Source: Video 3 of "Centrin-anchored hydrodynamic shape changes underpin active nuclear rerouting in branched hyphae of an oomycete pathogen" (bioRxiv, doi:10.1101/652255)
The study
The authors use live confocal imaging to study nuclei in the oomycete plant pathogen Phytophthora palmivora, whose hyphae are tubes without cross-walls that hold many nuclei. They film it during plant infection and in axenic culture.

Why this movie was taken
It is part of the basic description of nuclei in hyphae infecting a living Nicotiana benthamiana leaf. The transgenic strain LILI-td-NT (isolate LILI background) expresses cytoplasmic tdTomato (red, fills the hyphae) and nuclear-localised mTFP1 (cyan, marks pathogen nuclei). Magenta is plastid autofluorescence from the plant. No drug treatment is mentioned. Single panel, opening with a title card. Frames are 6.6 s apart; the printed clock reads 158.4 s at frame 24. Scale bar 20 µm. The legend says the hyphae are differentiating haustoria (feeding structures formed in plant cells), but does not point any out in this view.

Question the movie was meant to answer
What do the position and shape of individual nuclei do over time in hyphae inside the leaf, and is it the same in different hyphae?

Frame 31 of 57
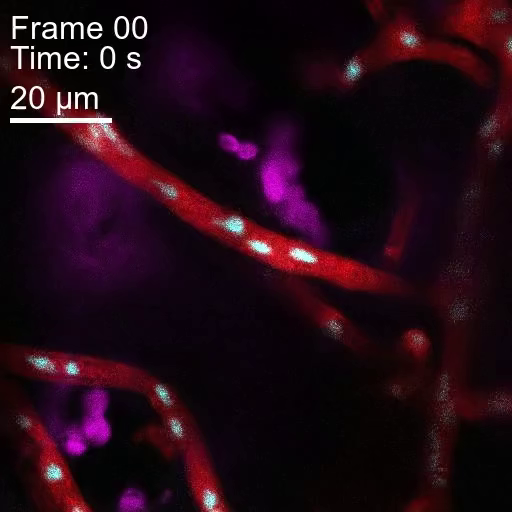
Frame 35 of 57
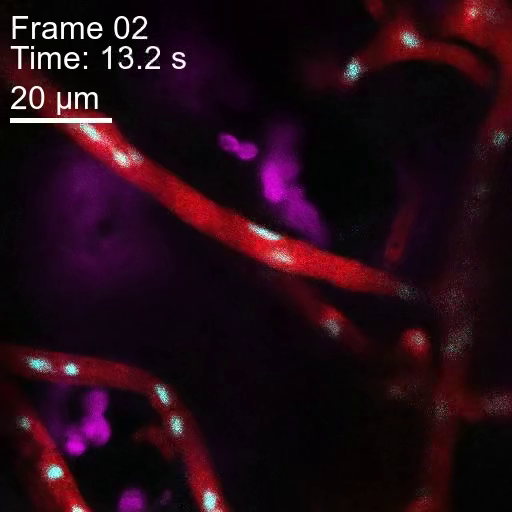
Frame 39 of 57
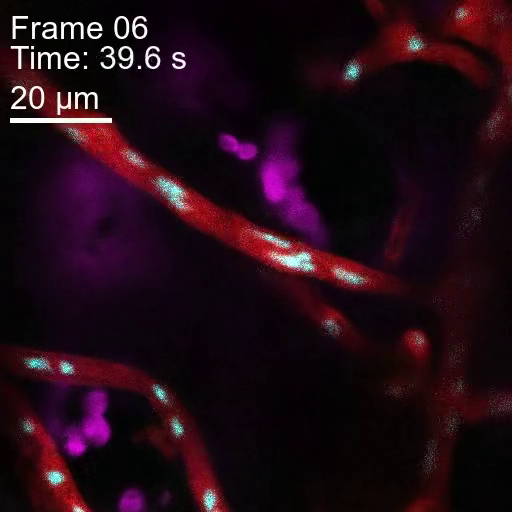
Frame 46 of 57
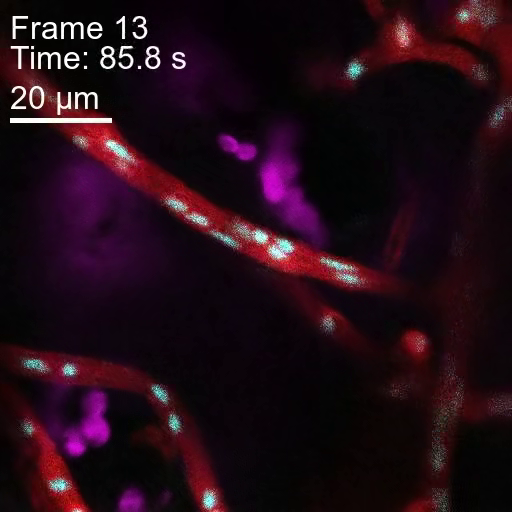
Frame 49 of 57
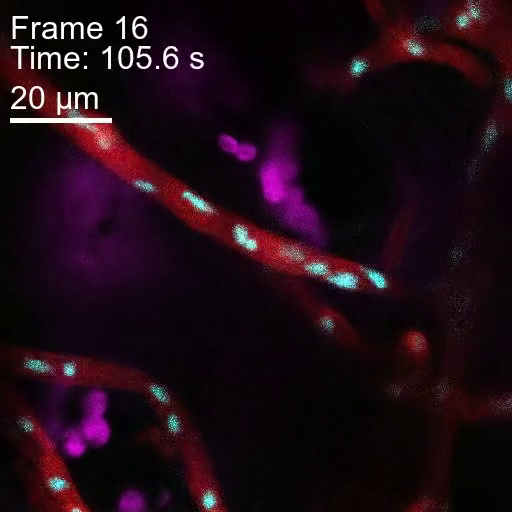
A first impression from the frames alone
Fast one-way nuclear traffic in one hypha beside almost parked nuclei in others. Seen: nuclei in the central hypha pass toward the junction in steps of several to about 16 µm per 6.6 s (simplest matching), while nuclei in the lower hyphae stay within about 3 µm of their start over 158 s. Plastids do not shift, so stage drift is excluded. Established: in coenocytic hyphae, pressure-driven flow, motors and anchoring can all set nuclear position. Inference: flow or anchoring is gated hypha by hypha, for example by different pressure gradients, plugs, vacuolation or cortical tethering. Whether the lower hyphae join the central one within the leaf is not visible.

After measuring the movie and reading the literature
Fast nuclei in one hypha, parked in neighbours
Inside an infected leaf, nuclei stream quickly through one tube of the pathogen while nuclei in nearby tubes barely move for two and a half minutes, a contrast the authors themselves report from this same film.

Hyphae of Phytophthora palmivora are open tubes with many nuclei. The first reader saw nuclei racing along one hypha in a leaf while those in neighbouring hyphae hardly moved. That is correct, but the cause cannot be tested here: there is no inert tracer of flow, and connections between the hyphae lie outside the optical plane.

The field is steady, with drift below 0.1 µm for most of the film. All seven nuclei tracked in two lower hyphae moved only 0.4-2.5 µm net in 158 s, with a largest excursion of 3.1 µm. Along the central hypha the pattern of nuclei is almost unrecognisable from one frame to the next. In the 11 intervals where matching is good, all 11 shifts are toward the junction, by 0.2-5.7 µm per 6.6 s. Of all 24 intervals, 21 are forward, one is zero and two are backward; the backward ones are barely better than their alternatives. The quoted 16 µm steps match equally poorly, so neither that speed nor strict one-way traffic is secure. Some stretched central nuclei hold their place while others pass.

Other films of the paper also show parked and moving nuclei in one field, in very different proportions: 63 of 77 detections parked in the other leaf film, 291 of 1788 in an axenic film.

Unequal bulk flow is the simplest account. The parked nuclei are compact, as if nothing pulls on them, and parking is more, not less, common under the microtubule drug benomyl, in one unmatched pair of fields. Both points weigh mildly against tethering of every parked nucleus. Plugs, dead ends and temporary pauses remain open. Gating 'hypha by hypha' goes beyond the data: at the upper right, one parked nucleus left and another took up the same site within about 1 µm. That is one event, and the authors' model already includes anchoring at branch points.

The finding itself is in the paper. The text reports continuous flow in segment b and no detectable movement in segment a, and Figure 3A-B shows this very field, rotated. The published version, PMC6775453, repeats it. What is added is displacement numbers and one minor refill event, so interest is low.

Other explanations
1. Temporary pause, every hypha alternating: about 0.2. For: one upper-right branch goes parked, moving, parked within about 30 s. Against: 0 of 2 lower hyphae switch in 158 s; longer filming is lacking.
2. Lower hyphae plugged, dead-end or cut off: about 0.12. For: connection not visible. Against: nothing tests it; slow creep fits weak flow as well.
3. Active tethering of all lower nuclei against an unseen flow: about 0.07. For: anchored nuclei exist in the central hypha, and A-type behaviour needs microtubules. Against: compact lower nuclei; and under benomyl the parked fraction is higher (0.73) than in DMSO (0.29), not lower. That comparison is one field each, at different magnification, so it is weak.
4. Artefact: below 0.01.

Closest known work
PMC6775453 (mBio 2019, published version; opened for selected passages): same movie, same sentence on segments a and b. Nothing differs for the main finding; left over are our displacement numbers and one refill event.
PMC2694278 (opened): perspective on Neurospora streaming through septal pores and Woronin-body plugs; same theme, but a septate fungus and no side-by-side comparison of nuclei.
PMC5519613, PMC7600787, PMC13556228 (search results only, not opened): hyphal compartments, syncytia review, microtubule-driven nuclei in Podospora; background.

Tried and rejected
The first two central lines ran partly off the hypha; the ridge-fitted line in a check replaces them. Step sizes in fast intervals are rejected as aliased. Drift and repeated frames tested and excluded. Red texture as a flow proxy kept only as weak evidence. Tile overlap mixes hyphae and uses different lags, so the nucleus-level test with an offset null replaces it. The benomyl comparison is not matched for magnification or nuclear density.

